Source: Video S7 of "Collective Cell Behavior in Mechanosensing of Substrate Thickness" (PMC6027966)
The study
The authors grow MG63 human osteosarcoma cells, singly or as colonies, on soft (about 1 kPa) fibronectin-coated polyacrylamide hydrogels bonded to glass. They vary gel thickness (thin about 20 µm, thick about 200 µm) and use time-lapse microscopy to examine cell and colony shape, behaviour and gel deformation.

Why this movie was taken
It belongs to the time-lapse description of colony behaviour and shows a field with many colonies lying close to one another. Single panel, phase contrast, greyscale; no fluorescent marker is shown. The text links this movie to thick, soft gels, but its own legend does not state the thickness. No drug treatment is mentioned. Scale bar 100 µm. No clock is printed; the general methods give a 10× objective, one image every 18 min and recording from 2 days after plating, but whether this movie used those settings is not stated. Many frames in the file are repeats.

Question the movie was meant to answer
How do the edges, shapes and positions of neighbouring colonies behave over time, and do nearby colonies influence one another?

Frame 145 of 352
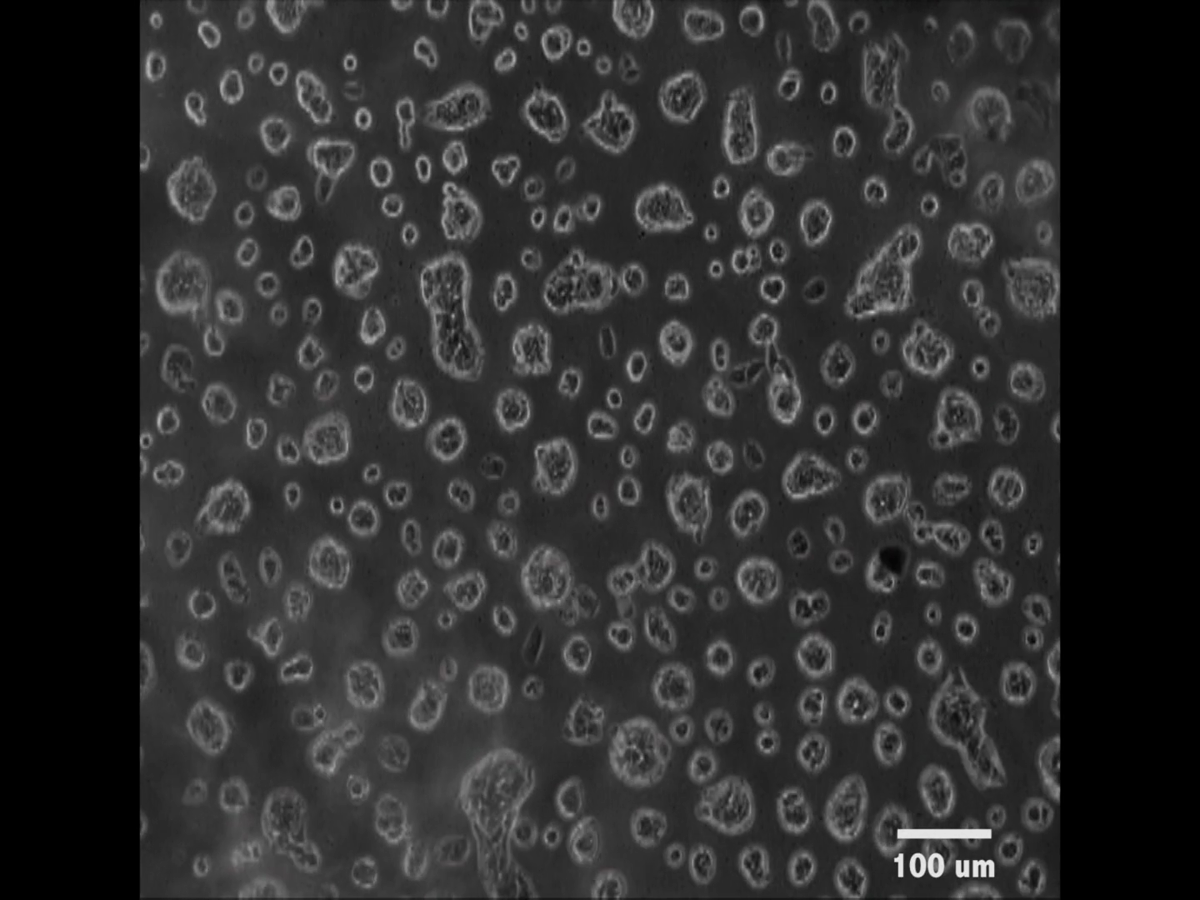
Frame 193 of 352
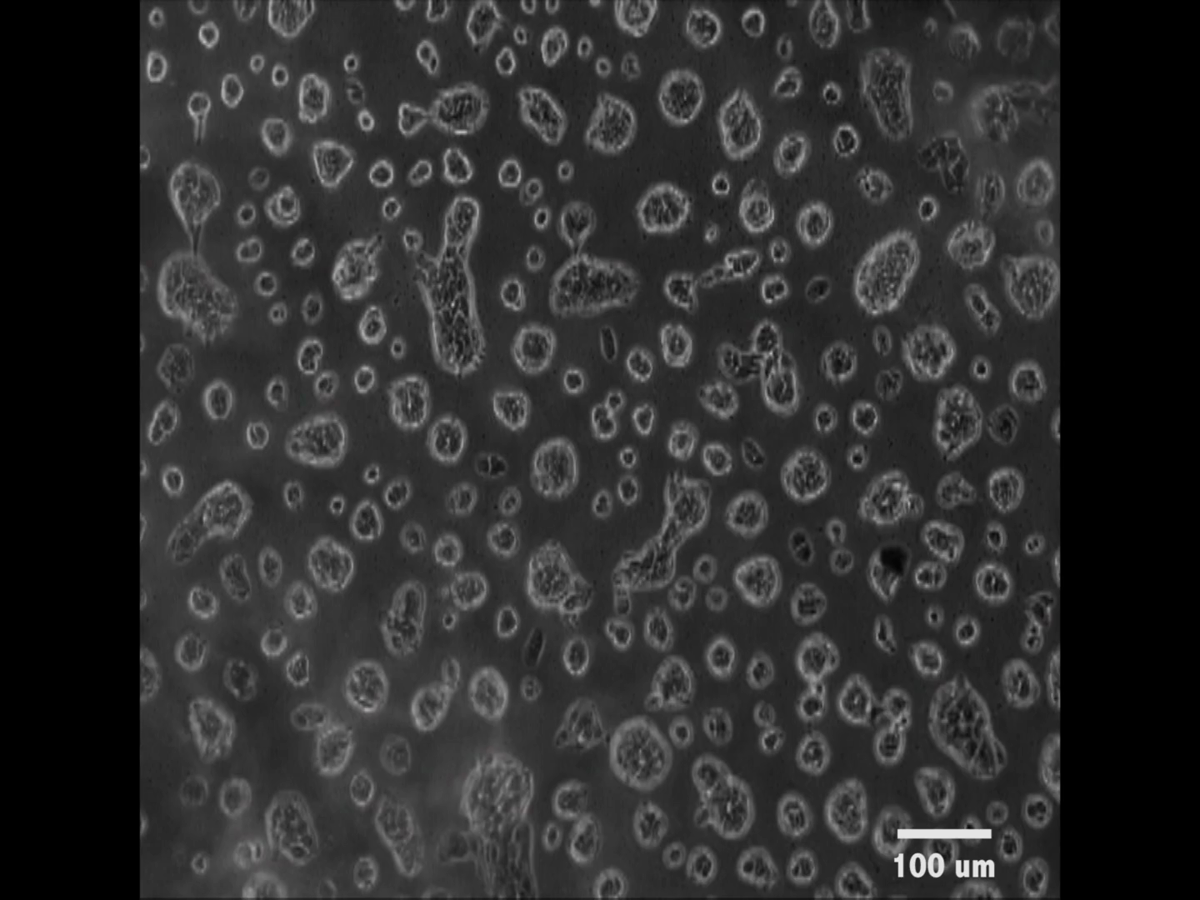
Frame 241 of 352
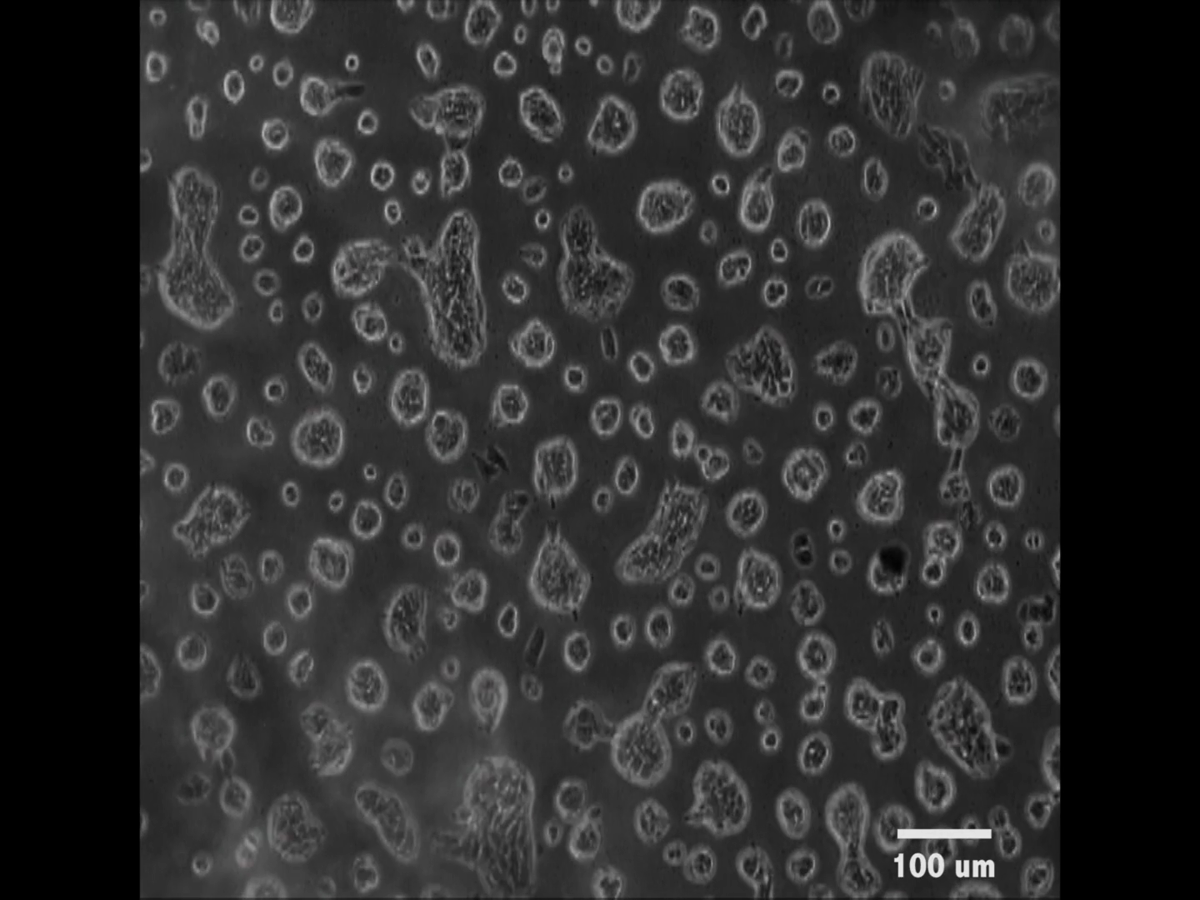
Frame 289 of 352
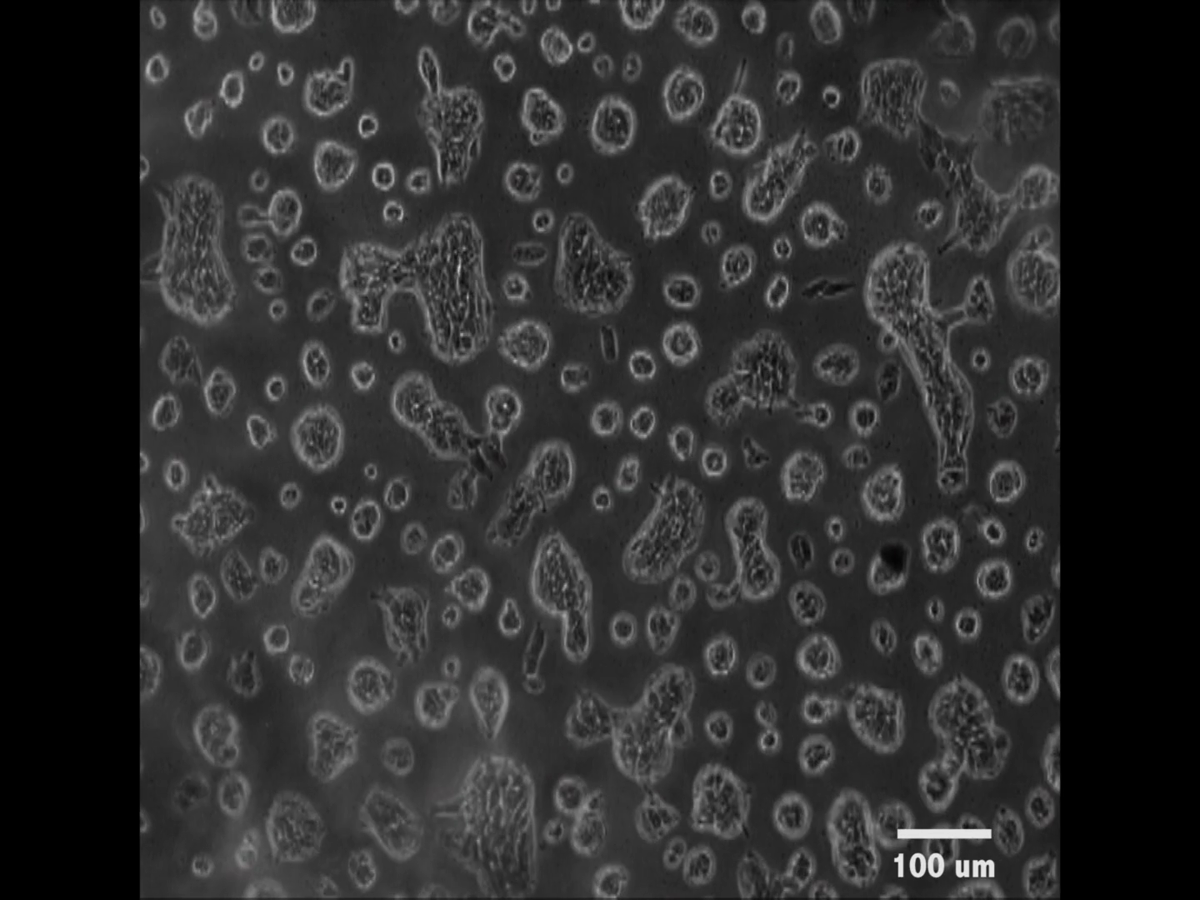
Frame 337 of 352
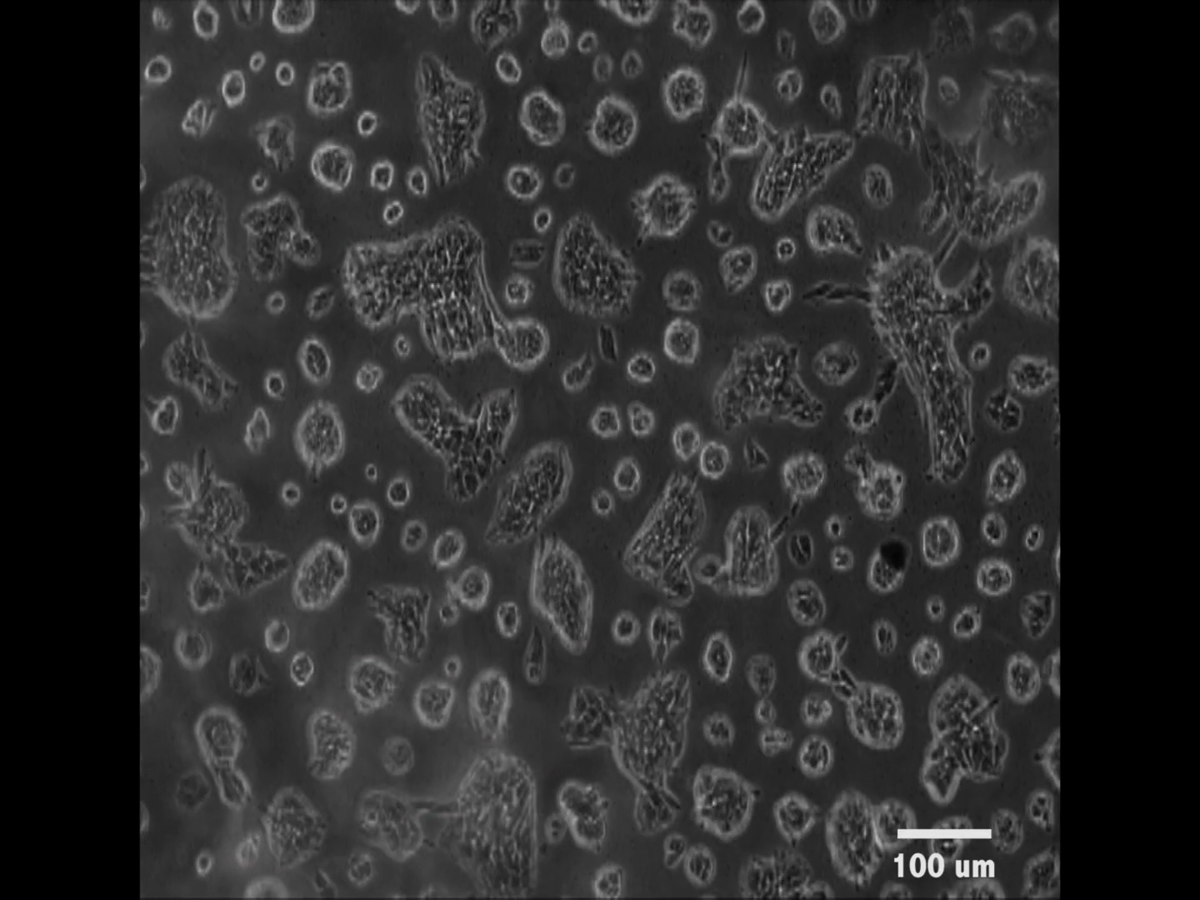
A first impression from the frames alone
Groups that incorporate thin, flat cells may be the ones that become flat sheets, largely independent of size. Seen: thin, low-halo elongated cells gather beside a small halo-bright colony just right of centre (about frames 109-138) and join it. By frames 217-266 that group is a ragged, weak-halo mass. The V does the same after two flat daughters of one division join its base: the base shows distinct flat cells by frames 305-345. The larger left column keeps a clear halo and smooth sides until at least frame 276. Loss of the halo therefore does not strictly follow size. Inference: a few well-adherent cells may seed or template spreading by laying down matrix, transmitting tension or setting a front, so recruitment of flat cells could matter alongside a size threshold. My earlier size explanation does not predict this order.

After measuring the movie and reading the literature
Flat cells join some flattening colonies, cause untested
In one movie of bone-cancer cell colonies on a soft gel, 8 trackable groups ended as flat sheets and 5 of those had been joined by thin flat cells, against 2 of 12 groups that stayed bright, but larger size and fusion go along with it and the cause was not tested.

First, the limits. Whether flat cells cause colonies to flatten was not tested and cannot be from this movie: size-matched colonies are too few, tracking is imperfect, and flat-cell joining, fusion and size go together. What follows is association in one field.

Osteosarcoma cells on soft gel form mounds with a bright phase halo. The first reader saw thin flat cells join two groups that later lost the halo, and proposed that flat cells seed flattening largely regardless of size.

The named events are real. The movie has 44 true time points. Right of centre, a low-halo cell present from the start yields two flat daughters, which reach a bright colony by frame 161; the group flattens by about frame 241. In the V, a low-halo cell divides near frame 177 and its daughters reach two different lobes. The left lobe stays at brightness 32-36 until frame 241 and falls to 16.6 by 337. In both of these two cases contact precedes most of the change, but whole colonies fuse at the same time, and some 'joining' cells in the right-hand mass look like the colony's own bud.

Counts are mixed. Size matters: 7 of 13 large objects but 2 of 31 smaller ones were flat at the end (rho -0.46, p 0.0015), against 'independent of size'. Even so, 6 of 13 large ones were not flat. Among 20 trackable groups, a flat-cell ancestor was flagged in 5 of 8 flat and 2 of 12 non-flat (p about 0.06). That favours the first reader, but the rim-brightness difference (p 0.03) disappears at a looser cut-off (p 0.24). Fusion does no better: 5 of 13 fused objects flat, 4 of 31 others (p about 0.10).

Exceptions run both ways. One group of bright colonies fuses and flattens with no thin cell seen joining. The left column has dark cells in its neck at frames 97-129, yet stays bright for long, and a flat pair bridging to a round colony leaves it bright at frames 337-352. In other movies an isolated thin clone spreads, and one of two thick clones grows a ragged thin rim, without recruitment.

My leading account, at 45%, is growth plus coalescence, with flat cells often part of the bridge; a real contribution from flat cells is the main rival at 25%. Forces and matrix are untested.

The source paper reports bridging and coalescence from this movie and flattening of large colonies on thin gels, not this link. Neighbours are known to make single cells spread on soft gels. What is new is a weak association.

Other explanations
1. Flat cells help or seed flattening (first reader). FOR: touch before the main drop in 2 of 2 named cases; ancestor flagged in 5 of 8 flat vs 2 of 12 non-flat; p=0.03 on rim brightness. AGAINST: lost at a looser cut-off (p=0.24); 1 clean flat group without one; 2 of 7 flagged groups not flat; groups with a flat ancestor are also larger (median 7,724 vs 4,583 px); a flat pair bridging to a round colony leaves it bright at f337-352. About 25%.

2. Size or age alone. FOR: strongest single association (rho -0.46). AGAINST: 6 of 13 large objects not flat; left column larger and brighter than the mass; abrupt change in the V. About 15%.

3. Local gel or coating difference flattens lone cells and nearby colonies alike. FOR: the low-halo cells in both named cases exist at f1. AGAINST: bright round colonies sit beside flat cells to the end. Thickness is not stated. About 10%.

4. Focus or haze artefact. AGAINST: named cases lie in the clear centre and neighbours in the same crops keep halos. Some flagged groups (left side) lie nearer the haze. About 5%.

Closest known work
Nearest: PMC6027966 (source; opened). Same cells, gel and movie; reports bridging, coalescence and size-linked flattening. Left as new: only the possible link between flat-cell joining or fusion and flattening in this field, which is unproven.

PMC5933002 (opened, passages): stem cells on 500 Pa polyacrylamide spread when neighbours are close and reach toward them. Same principle, that neighbours turn round cells flat on soft gel; differs in single cells, no colonies, no flat seeds.

PMC2711623 (opened, passages): round cells on linear soft gels keep their shape unless very close or touching. Single cells.

PMC12442610 (opened, passages): breast carcinoma spheroids flatten into monolayers ('wetting') through changed adhesion and fluidity. Same shape change; the trigger is a gene, not merger.

PMC11908352 and PMC6769856 (abstract openings only): wetting control, and leader cells in ovarian spheroids. Analogy only.

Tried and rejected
Two segmentations merged objects and were discarded; the third is usable with some fused masks. Edge-maximum halo separated flat from bright objects poorly; ring mean, object mean and dark fraction were used, checked on a visible flat cell (ring 14 vs 32-37 for bright neighbours). The tracker missed the nominated mass as flat-joined, and several links are doubtful. Series B collapsed onto the left column and was ignored. Dome C areas before f217 are inflated by fusion. The unmerged control had only 7 small objects and no brightness change (p=0.47), too few to show that unfused colonies cannot flatten. Colony 59 (2,100-4,100 px masks) kept mean 30-36 throughout, but was not followed by eye at every frame. My first version said the interpretation was not supported and put the fusion account at 65%; the counts do not justify either. Time in hours is unknown.

